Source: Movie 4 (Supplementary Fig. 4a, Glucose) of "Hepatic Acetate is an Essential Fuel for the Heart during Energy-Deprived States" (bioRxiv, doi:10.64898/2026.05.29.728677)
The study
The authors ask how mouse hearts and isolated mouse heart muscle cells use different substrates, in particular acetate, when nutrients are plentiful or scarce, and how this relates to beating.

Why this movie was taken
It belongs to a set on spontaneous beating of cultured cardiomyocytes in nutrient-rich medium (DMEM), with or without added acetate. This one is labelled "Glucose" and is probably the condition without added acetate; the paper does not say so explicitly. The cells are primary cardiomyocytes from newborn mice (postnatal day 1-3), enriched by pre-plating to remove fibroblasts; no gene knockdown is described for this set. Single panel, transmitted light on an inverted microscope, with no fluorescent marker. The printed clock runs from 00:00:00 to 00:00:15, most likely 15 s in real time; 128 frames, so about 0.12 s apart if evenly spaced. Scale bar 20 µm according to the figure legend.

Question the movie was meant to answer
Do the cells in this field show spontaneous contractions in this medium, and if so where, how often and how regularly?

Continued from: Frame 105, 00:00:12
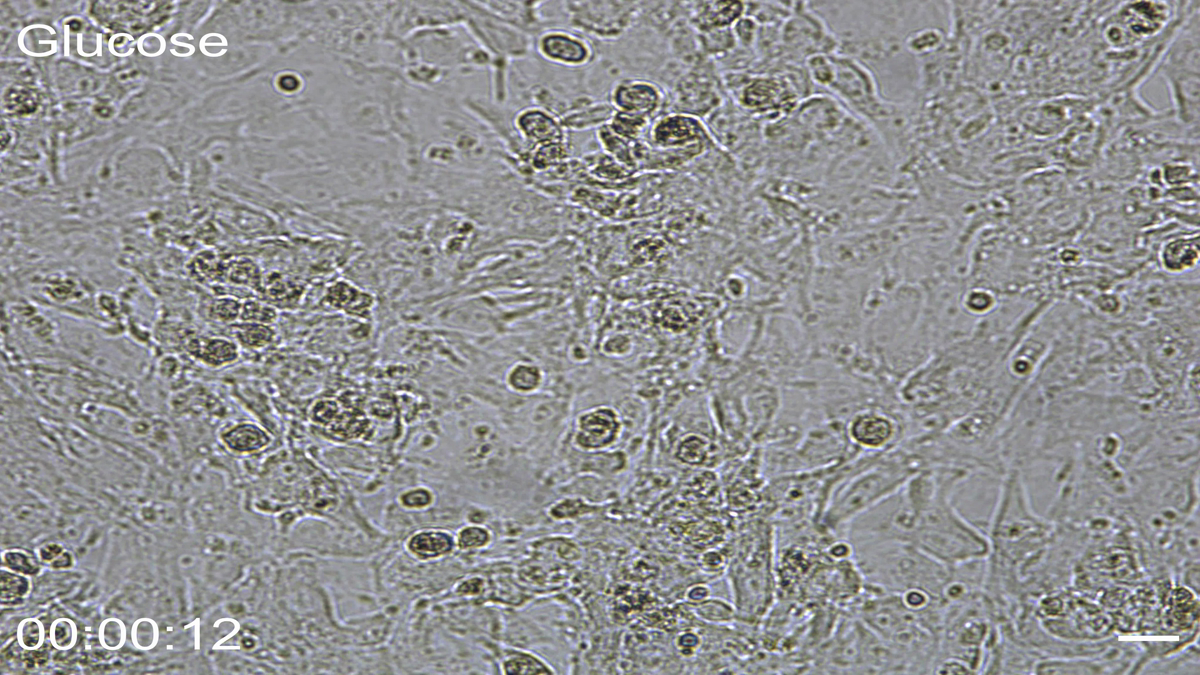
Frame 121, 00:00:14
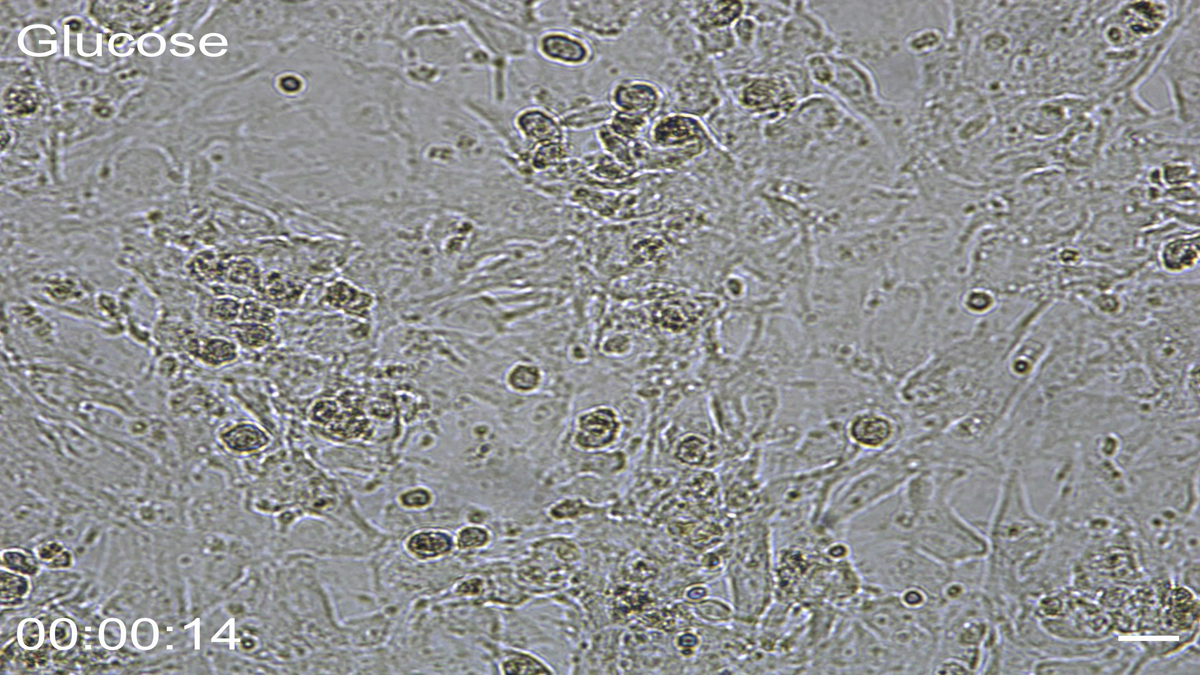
The layer has contracted about five more times and is starting a further beat. A full contraction came soon after the last note, another about 0.35 s later, then a short rest, and then three more at 0.25-0.35 s spacing. In most of these, both central islands and the lateral cluster shortened together and recovered fully. In this frame the lower island and the flat cells by the far edge are already displaced while the upper island is still at rest, so the layer is caught part-way through a beat.

The intervals remain uneven, mixing about a quarter of a second with nearly half a second, but no sustained slow rhythm appears. Small changes in how long the pacing cells take to reach threshold would be enough; movement does not reveal the source.

The displacements are about as large as near the start, so the layer shows no clear weakening over 14 s of beating. The large round cell between the islands stayed put, so local pulling still fits better than a stage jolt.

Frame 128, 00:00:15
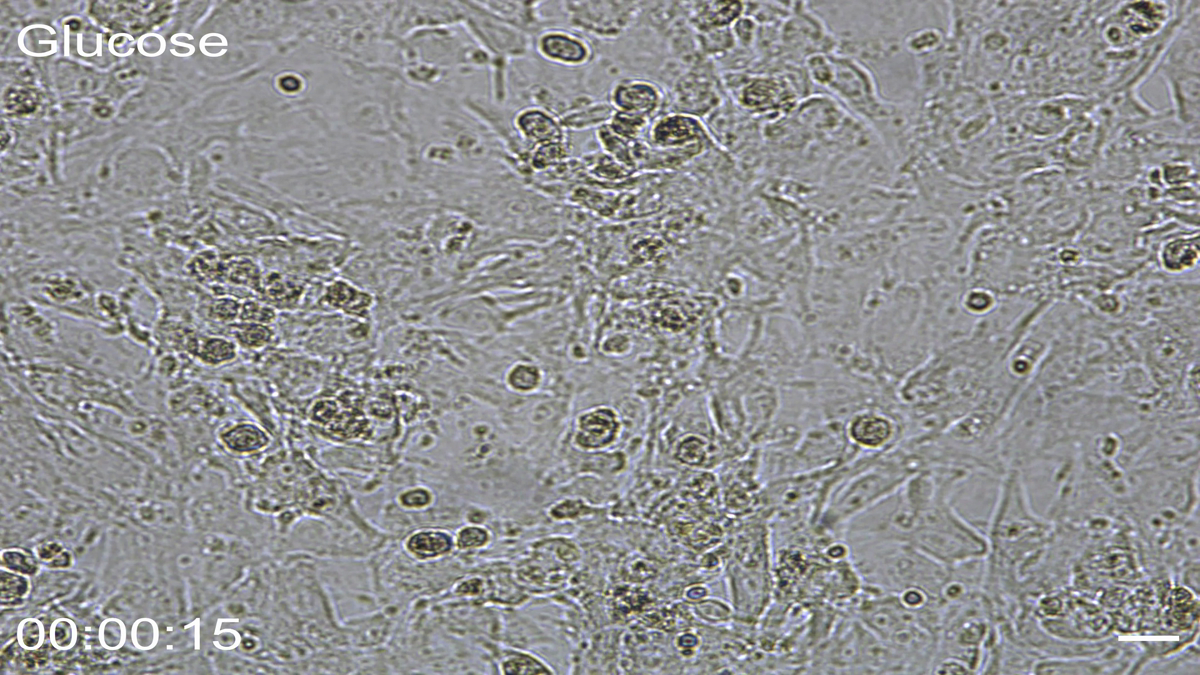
The layer completes the beat begun in the last note, beats again, and ends the movie partly shortened in one more. The upper island, with the upper and far parts of the layer, is displaced first. Everything then relaxes, a twitch passes through upper and lower parts in successive frames, and after another brief rest the small round cells beside the lower island are drawn in once more. These movements are about 0.25-0.4 s apart, so the layer ends at the same fast pace.

Full recoil between beats shows that myosin still releases and, probably, that calcium is still cleared after 15 s. Quick return within about 0.25 s is the rule in this field, so it gives no reason to doubt a beat or to invoke afterdepolarisation.

These cells therefore beat spontaneously about forty times in 15 s, if the clock is real time, in runs near 3 per second broken by rests of up to about a second. The upper and lower central islands and the lateral cluster all take part. Motion alone cannot identify the fuel.

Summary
This layer of newborn mouse heart cells beats without stimulation, and quickly. In such cells generally, spontaneous depolarisation admits calcium, the sarcoplasmic reticulum releases more, and myosin shortens the cell until pumps and exchangers remove the calcium. Here only the mechanical result is visible. In a full beat, cells on opposite sides of the upper central island, and likewise of the lower one, move toward each other by up to about 1 µm, then spring back within 0.1-0.2 s. Small round cells beside the lower island are probably towed. The lateral cluster and some flat cells near the far edge move in the same beats; cells in the lower corner hardly move.

The beats come in runs, with twitches about 0.25-0.35 s apart. Clear runs began soon after 00:00:01, near 00:00:03 and near 00:00:07; the second lasted, with little rest, until about 00:00:07. The longest rest, about 1 s between beats, preceded the restart near 00:00:03, and shorter rests of about half a second came near 00:00:10 and 00:00:11. The layer ended partly shortened. The whole field also drifted slowly by about 1 µm, so only quick, reversing movements count as beats.

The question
Yes, these cells contract spontaneously, mainly at the upper and lower central islands and the cluster beside them. I count about forty contractions in 15 s, near 160 per minute on average and about 3.2 per second within runs, if the clock is real time. The rhythm is fast but interrupted.

Presence and place are answered clearly; rate and regularity only partly. Each twitch occupies one or two frames, so samples 0.12 s apart can hide beats, make beats look like rests, or turn a still faster rate into an apparent 3 per second. The spaced frames above show few of the beats and can make the rhythm look slow. The partner field with acetate moves in nearly every second frame for much of its recording, at the sampling limit, so the two rates cannot be compared fairly, and one field each says nothing firm about fuel.

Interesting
First, the rests between runs might reflect a pacing site that pauses or hands over to another, or a wave that fails to enter this field. In other mouse heart cultures, runs of short intervals and long pauses occur and the site of origin switches often (PMC9541716). I am fairly sure of the runs, less sure that every rest is silent. Imaging at 50 frames per second or more, with voltage or calcium dye, would test this.

Second, the upper and lower parts of the layer sometimes moved together and sometimes in successive frames. The lag is graded from the upper edge of the field to the lower and is much longer than conduction near 29 cm/s would give (PMC9541716), so line-by-line camera readout is a likely cause; slow conduction or towing is possible. Fast imaging with the dish rotated, then a gap-junction blocker or myosin inhibitor, would separate them.

Third, movement was strongest around the granular islands, yet some flat cells near the far edge moved by about half a micrometre while other flat cells showed little. The still ones may be surviving fibroblasts, which can load neighbouring muscle cells, or poorly contracting cardiomyocytes. I am unsure of their identity. Troponin and vimentin staining of the same field, matched to motion or traction maps, would show who shortens and who is stretched.

